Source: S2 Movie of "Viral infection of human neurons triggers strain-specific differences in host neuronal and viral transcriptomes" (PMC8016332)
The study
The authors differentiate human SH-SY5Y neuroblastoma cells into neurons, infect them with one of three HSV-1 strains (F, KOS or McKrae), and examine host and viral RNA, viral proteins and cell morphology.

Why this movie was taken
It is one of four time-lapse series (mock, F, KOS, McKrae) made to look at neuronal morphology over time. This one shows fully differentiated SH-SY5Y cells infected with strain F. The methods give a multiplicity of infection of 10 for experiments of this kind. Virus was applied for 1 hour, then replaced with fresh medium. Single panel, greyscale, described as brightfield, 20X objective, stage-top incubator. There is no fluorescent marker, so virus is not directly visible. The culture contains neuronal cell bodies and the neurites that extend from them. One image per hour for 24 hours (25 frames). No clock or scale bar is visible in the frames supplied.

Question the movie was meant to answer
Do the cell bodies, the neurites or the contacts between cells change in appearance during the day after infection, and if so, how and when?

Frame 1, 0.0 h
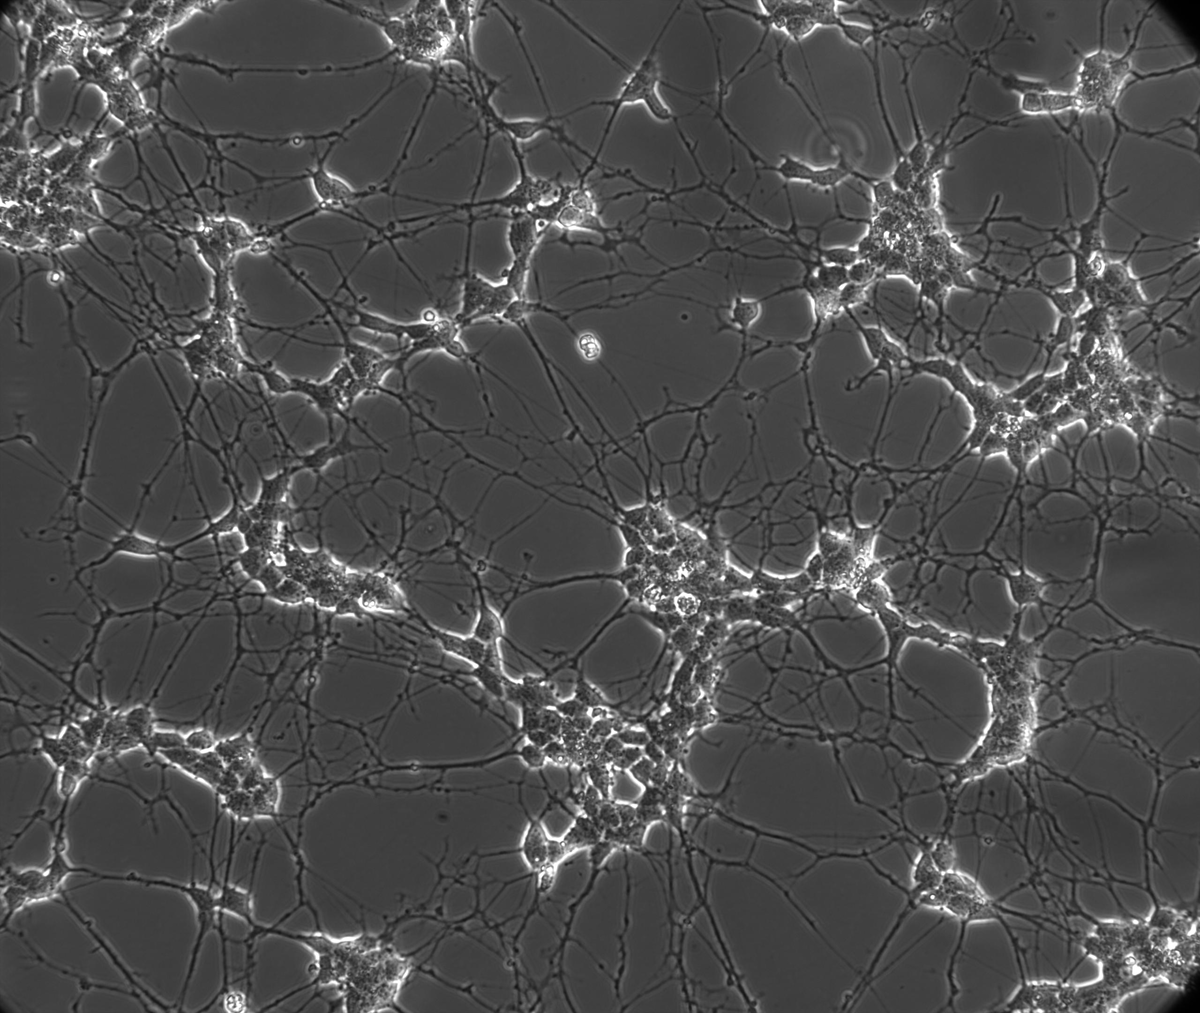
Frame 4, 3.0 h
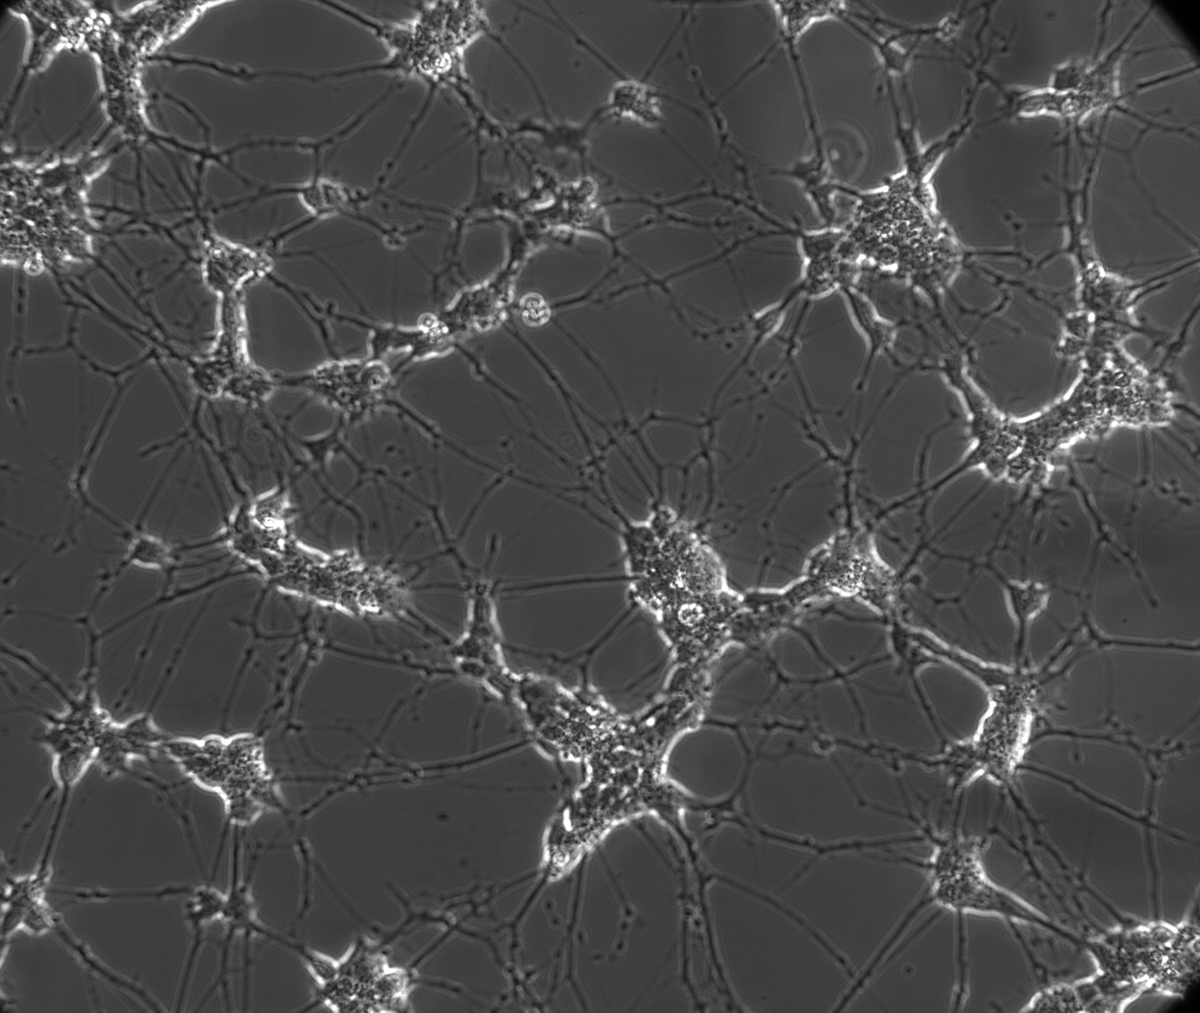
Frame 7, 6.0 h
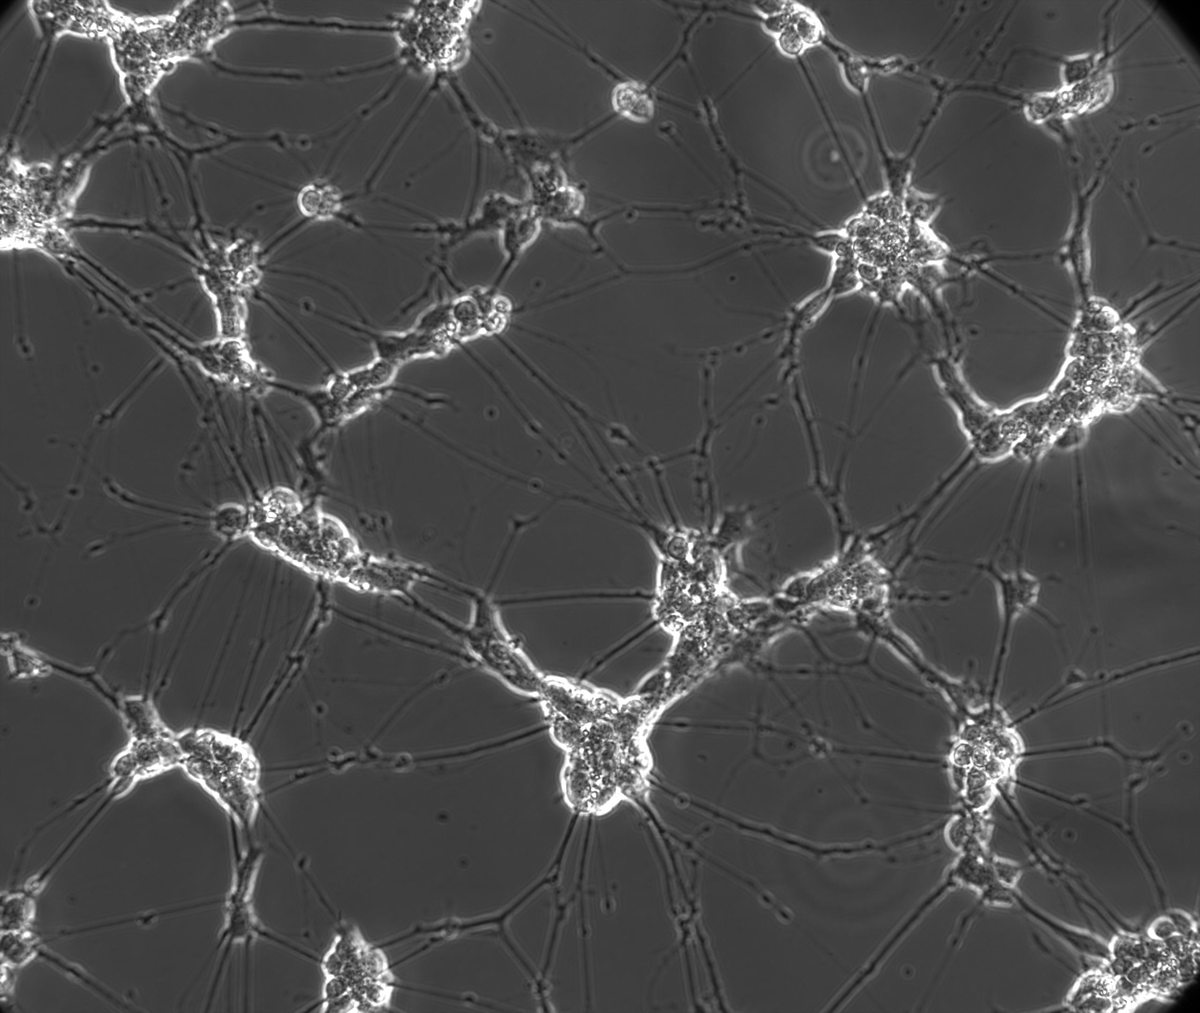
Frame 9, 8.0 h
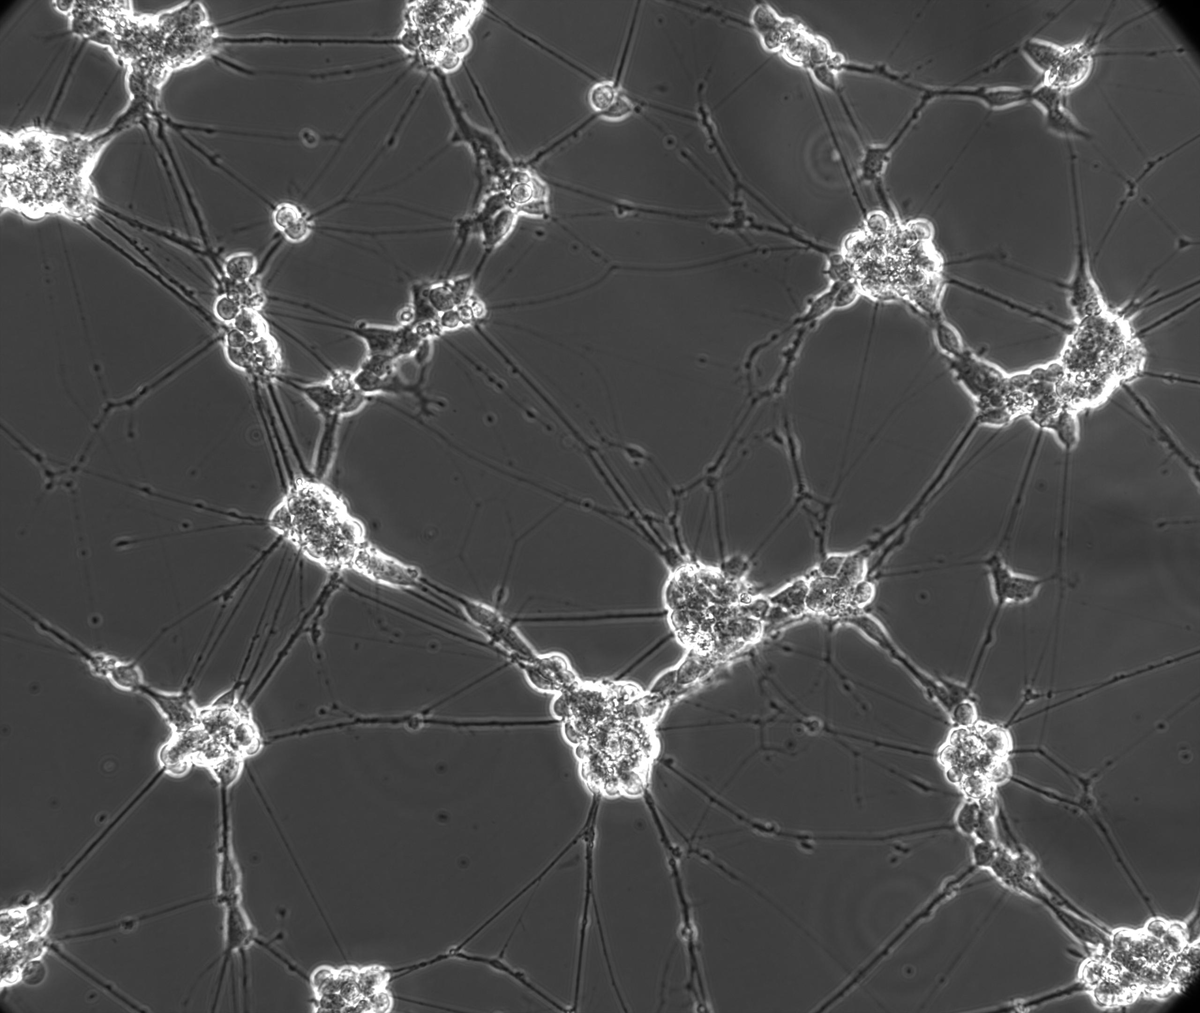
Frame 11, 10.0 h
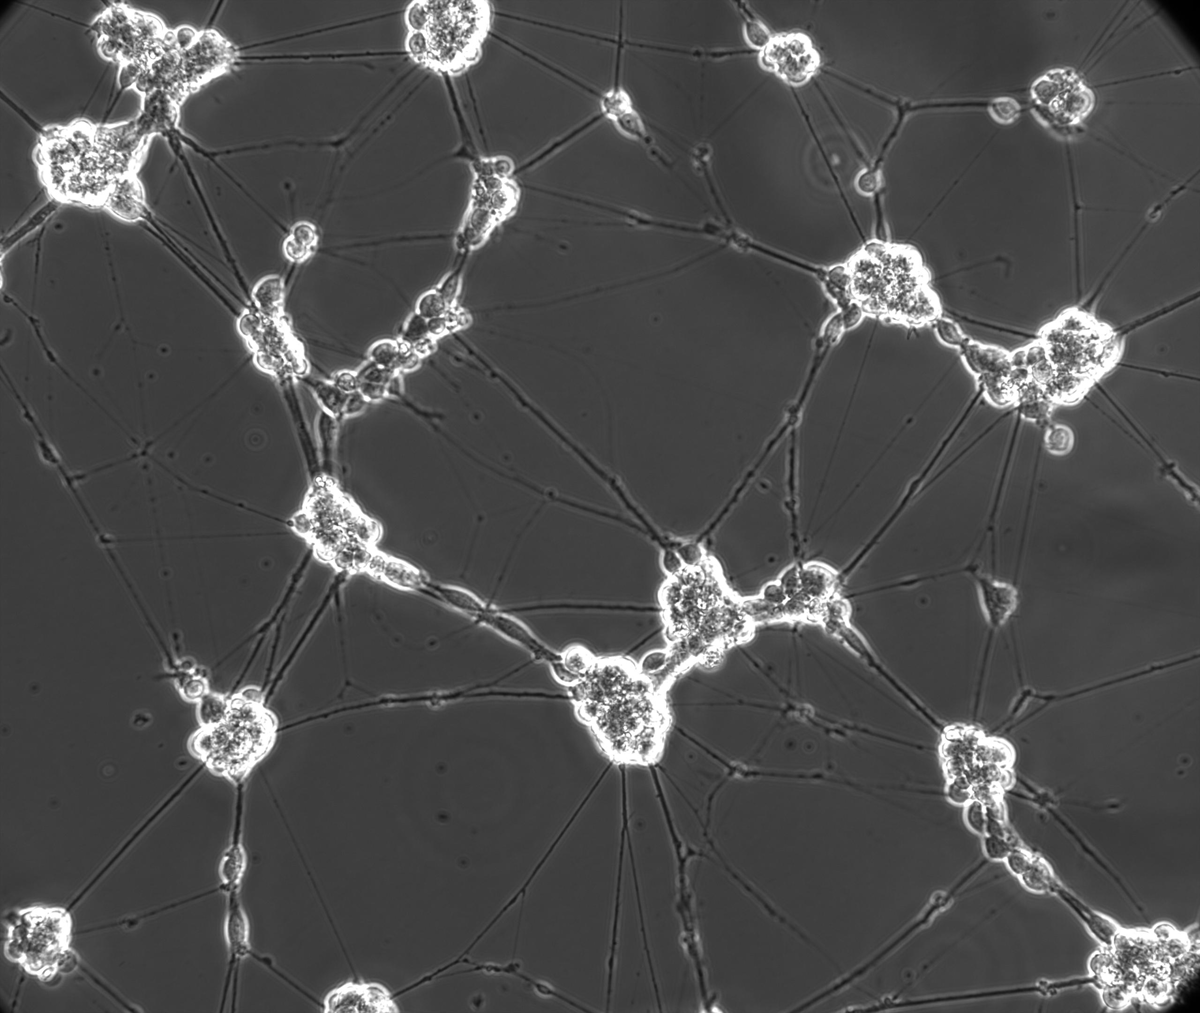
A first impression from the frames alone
Neurons contract in the first 1-3 h, earlier than late viral products are expected. In the frames, gaps inside the central cluster close, isolated neurons shrink and fine mesh thins by 3 h. In established HSV-1 timing, genome replication and late proteins mostly follow this window. Inference: the trigger could be glycoprotein engagement, tegument proteins delivered with virions, immediate-early proteins, or a soluble factor in the inoculum. Soft focus and handling could exaggerate it, although the notes record that mock neurons keep spread somata and mesh.

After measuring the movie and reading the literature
Infected neurons start contracting within a few hours
In one filmed field each, human neuron-like cells given herpes simplex virus strains KOS or McKrae pull together within the first three hours of filming and the uninfected field does not, but with strain F, the strain in question, gaps close over those hours while a clear overall contraction appears only in the fourth to fifth hour.

The first reader's claim does not pass its strictest test in its own movie. Measured by how far tissue texture converges inside clusters, strain F over frames 1-4 shrinks by 3.1% and mock by 2.3%, which are indistinguishable. F first separates from mock between frames 4 and 5, when 15 of 17 clusters converge at a mean of 6.0% per hour, and peaks in the next hour. The image also softens at once: neurite sharpness falls by about 40% by frame 4, and blurring frame 1 alone reproduces most of the apparent loss of cell area. Loss of fine mesh by 3 h is F 32%, KOS 20%, McKrae 13% and mock 15%, so it is not a sign of infection by itself.

Something does happen early, though. In F the number of closed gaps inside clusters falls from 16 to 8 by frame 4, where blur alone leaves 14-15 and mock goes from 21 to 19; gap area does not give the same support. By eye the central holes close by frame 4 and single neurons round up between frames 4 and 6. Both other infected movies contract beyond mock within frames 1-4: KOS by 26% and McKrae by 17%, with steady neurite sharpness. McKrae separates in the first interval (11 of 15 clusters), KOS from the second (15 of 18). The result is therefore 2 of 3 infected fields within the window, 3 of 3 by frame 5, and 0 of 1 mock.

The clock shifts the interpretation. Virus was applied for an hour before imaging, and the paper's 12 hpi image matches frame 12, so frame 4 is about 4 hpi. Immediate-early and early proteins are expected by then (established knowledge), while titre is nearly flat to 6 hpi. An early-infection loss of adhesion with contraction is the economical account (inference). Cause is untested: there is no inactivated virus, virion-free inoculum, inhibitor or replicate field, and mock received medium only.

The paper describes rounding and clustering by 12 hpi and shows it by SEM at 6 hpi for McKrae, without an onset time in what I read. The nearest other paper opened found weaker neurite staining from 4 hpi and shrunken cortical neurons by 8 hpi. What is left is an hourly onset for a known effect, from one field per strain. Autofocused short-interval imaging with inactivated virus and virion-free inoculum would decide it.

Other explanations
1. Entry, glycoprotein or tegument trigger (about 25%). For: McKrae separates from mock in the first filmed interval (40); HSV binding signals through EGFR-PI3K and ROCK-LIMK-cofilin (review, 32). Against: F does not separate until 4>5 and KOS not until 2>3 (40). Untested.
2. Soluble factor in the inoculum (about 15%). For: mock received virus-free medium; virion purification is stated for the transcriptomics, not for the movies (5, 28). Against: contraction grows for hours after the inoculum is replaced. Untested.
3. Handling or medium change (about 5% as main cause). For: mock loses sharpness and 11% of skeleton density in hour 1, and 12/15 mock clusters converge slightly in that hour (10, 16, 40). Against: mock magnitude stays at about 1%/h.
4. Focus drift (about 5% overall, but the leading account of F's area and mesh change in frames 1-3) (16, 33, 40). Against as a full account: gap count halves in F but not under blur (41); KOS and McKrae are sharp.
5. Well, field or stage-order difference. Cannot be excluded with one field each; KOS and McKrae have 24 frames and F and mock 25 (2-4).

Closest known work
Nearest opened, other than the source: PMC7940845 (passages, 31). HSV-1 in fixed cortical neurons at 1, 4 and 8 hpi: primary neurite number unchanged at 1 hpi, neuritic MAP-2/PSD-95 staining weaker from 4 hpi, shrunken neurons at 8 hpi; it says the responsible replication stage is unknown. Same time scale; differs in cells, fixed samples and no soma clustering.
PMC8016332 (source, passages and figures opened): same phenotype at 6 hpi (McKrae SEM) and 12 hpi; no onset time.
Left as new: only an hourly onset for collective soma contraction in differentiated SH-SY5Y cells, one field per strain.
PMC5850399 (review passages, 32): Rho GTPase and ROCK-LIMK-cofilin signalling at entry; mechanism lead only.
PMC8785254 (passages, 39): cofilin/F-actin at entry in SH-SY5Y and N2a; no contraction time course in those passages.
PMC10385634 (abstract opening only, 25): ICP4-linked Rap1b activation. PMC12584624 (abstract opening only, 13): HCMV neurite retraction.

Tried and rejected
Cluster area and Laplacian sharpness: blur-sensitive, not relied on for F (10, 16, 26). Otsu area merged mesh with somata (26). My earlier claim that F contracts detectably in interval 3>4 and KOS in 1>2 rested on each movie's own CI (33); compared with mock directly, neither separates (40), so both are withdrawn. Sign counts alone do not separate early infected from mock clusters; magnitude does (40). Gap counter is noisy (mock 11-23; gap areas fluctuate) and picks few gaps in McKrae (7 > 2, blur alone 4-5) (41). Mesh thinning by 3 h: not infection-specific. Strain ranking of onset: not claimed, one field each. Isolated-neuron crops poorly centred (27), eye check only; no isolated neurons were counted. CIs are over clusters within one field, not replicates. Ten open-PMC searches only.

